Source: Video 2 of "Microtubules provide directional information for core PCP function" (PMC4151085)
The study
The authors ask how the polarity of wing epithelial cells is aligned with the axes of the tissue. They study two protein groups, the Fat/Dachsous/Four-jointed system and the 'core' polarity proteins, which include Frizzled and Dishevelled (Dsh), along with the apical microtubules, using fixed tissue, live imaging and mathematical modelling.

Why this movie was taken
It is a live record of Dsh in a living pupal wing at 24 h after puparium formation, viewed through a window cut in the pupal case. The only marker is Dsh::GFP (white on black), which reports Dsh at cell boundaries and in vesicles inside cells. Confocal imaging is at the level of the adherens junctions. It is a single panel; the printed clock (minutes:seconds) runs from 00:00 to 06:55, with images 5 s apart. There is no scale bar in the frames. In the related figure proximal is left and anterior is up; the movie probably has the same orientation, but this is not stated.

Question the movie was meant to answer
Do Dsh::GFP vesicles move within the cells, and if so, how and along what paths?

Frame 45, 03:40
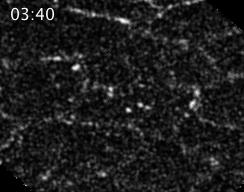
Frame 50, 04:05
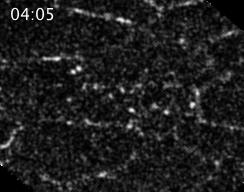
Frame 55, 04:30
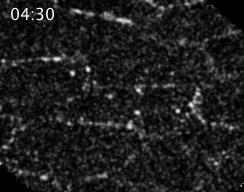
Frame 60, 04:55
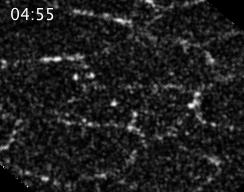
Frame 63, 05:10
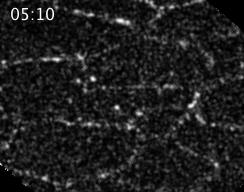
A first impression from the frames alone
Two vesicles from one Dsh body lie on opposite sides of a junction, then converge distally. Seen: a body condenses on the proximal side of the transverse boundary, resolves into two spots by 03:55, and from about 04:25 to 05:10 the spots lie on opposite sides of that boundary. The front one then approaches the lateral boundary from the anterior neighbour's side, while the rear one rounds the corner. They come together at 06:55. Established knowledge: vesicles do not normally pass between cells, although core polarity complexes bridge two cells. Inference: simplest is travel at a depth where the sloping membranes are displaced. More unusual options are parallel transport in two neighbouring cells, or internalisation of a two-cell junctional complex followed by separation. The notes cover the crossing but not the convergence of vesicles that had straddled a junction.

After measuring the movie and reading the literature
Paired Dsh vesicles briefly straddle a cell outline
In one living fly wing, two bright Dsh spots that appeared together lay on opposite sides of a visible cell outline for about a minute and then met again; whether they were in one cell or two cannot be told from this flat movie.

The test that would decide this finding, imaging in depth with a label in only one cell, cannot be run on a single-plane Dsh::GFP movie. What follows rests on one pair of vesicles at one corner.

Dsh vesicles in the pupal wing are thought to leave one side of a cell and travel to the other. Here a bright body appears just proximal to the corner of a transverse boundary at about 03:30. It is already elongated almost at once, so one body splitting cannot be told from two arriving together. The two spots lie on opposite sides of the transverse outline in 13 of 13 frames from 04:20 to 05:20, and in 10 frames when both must clear it by 3 pixels. The front reaches about 0.4 um distal and the rear about 1 um proximal. They then draw together and form one spot in the last image. The rear spot crosses a persistent punctum at the corner; the signal there rises and falls as expected for a passing spot, but by less than half the expected amount, so its identity is likely and not certain. Straddling of the second, lateral outline is hardly supported: three frames, none at a 2 pixel margin.

Both pairs seen leaving this corner (2 of 2) straddle an outline, though different ones, and the earlier pair's upper spot lies close to the resolution limit. Recurrence at one place suggests geometry: vesicles slightly off the junction plane passing over displaced membranes. Spot brightness does not follow junction focus, but near-saturation weakens this. Against it, the boundary did not shift between the better-focused epochs, and 1 um is large for membrane slope. I therefore prefer this account at only about 62%. Two coincident vesicles, transport in two cells, and material outside the epithelium remain possible. Release of the two halves of a junctional complex fits poorly, because both spots start on the proximal side. Concurrent spots mostly do not share step velocities.

The source paper describes scission, fusion and shared paths, and Fig 4A' draws the loop across the outlines without comment. Its 73 frames end before the convergence. Videos 3 and 4 show no evident equivalent (0 of 2), a weak negative because they hold few long tracks. Searches found no report of such a pair. What is new is a small, timed detail of a known process; who owns the vesicles is open.

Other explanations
1. Two unrelated vesicles entering focus together, one in each cell (about 15%). For: double at f44, rapid appearance; rear identity not secure at the vertex. Against: similar brightness, joint appearance, both first seen on the proximal side, and final meeting.
2. Internalised two-cell junctional complex with parallel transport in neighbours, or true passage between cells (about 12%). For: origin within about 10 px of a junction; the rear spot travels from about 1 um inside one outline to inside another; EM shows microtubules anchored on both sides of a junction. Against: both spots begin on the same proximal side, so bilateral release does not fit; no positive step-velocity coupling (vx r = -0.48, within its shift-null range).
3. Particles outside the epithelium or bulk flow (about 10%). For: several spots share one winding route across outlines. Against: of nine concurrent pairs tested, none has vx r above its null range except t17-t24 discussed here: r = 0.25 against an upper limit of 0.10 (16 frames, low power); t14-t24 is below its range (-0.54); the other seven lie within it. The paper states internalised Dsh::GFP always co-stains with membrane RFP.
4. Noise, drift or splicing (under 1%): drift about 0.05 px per frame and no frame-difference jump before the blank frame.

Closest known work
Nearest opened: PMC4151085 (source): same vesicles, shared paths, scission and fusion, loop drawn in Fig 4A'. Left as new: only the timed description that the two members of one pair lie on opposite sides of an outline before meeting; no new mechanism.
PMC2593845 (opened, passages): cites Shimada 2006 for Fmi/Fz vesicles budding from junctions and moving distally; Fmi/Fz puncta lack Stbm, which argues against vesicles with both halves of a bicellular complex.
PMC3094756 (opened, passages): internalised Fmi puncta first appear just below junctions, then spread basally; no live pairs.
PMC4440771 (opened, passages): Pk-driven Fmi-Vang endocytosis; puncta from apical to basal levels.
PMC4810745 (opened, passages): Dsh vesicle bias in distal wing and abdomen; no crossing.
PMC8061702 (opened, passages): review of polarised transport; no crossing.
PMC7857726 (opened, passages): cites Heck and Devenport 2017, trans-endocytosis of PCP complexes during cell division; that paper itself was not opened. By title it is the closest precedent for transfer, in dividing cells.
Eight searches used; none returned a report of a straddling Dsh pair.

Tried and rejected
Noise, drift, splicing: rejected. Bulk flow: not supported, low power, one of nine pairs above its null in vx. Spot-versus-junction brightness: no coupling, weakened by near-saturation. Membrane slope from boundary position by focus epoch: went against my reading, since no shift was seen in the better-focused epochs. Vertex signal test for rear identity: supports arrival and departure but recovers under half of the expected signal. Lateral-outline straddling: only 3 frames, none at a 2 px margin. Tracking in Videos 3 and 4: too insensitive; replaced by projections. Fusion: inconclusive.

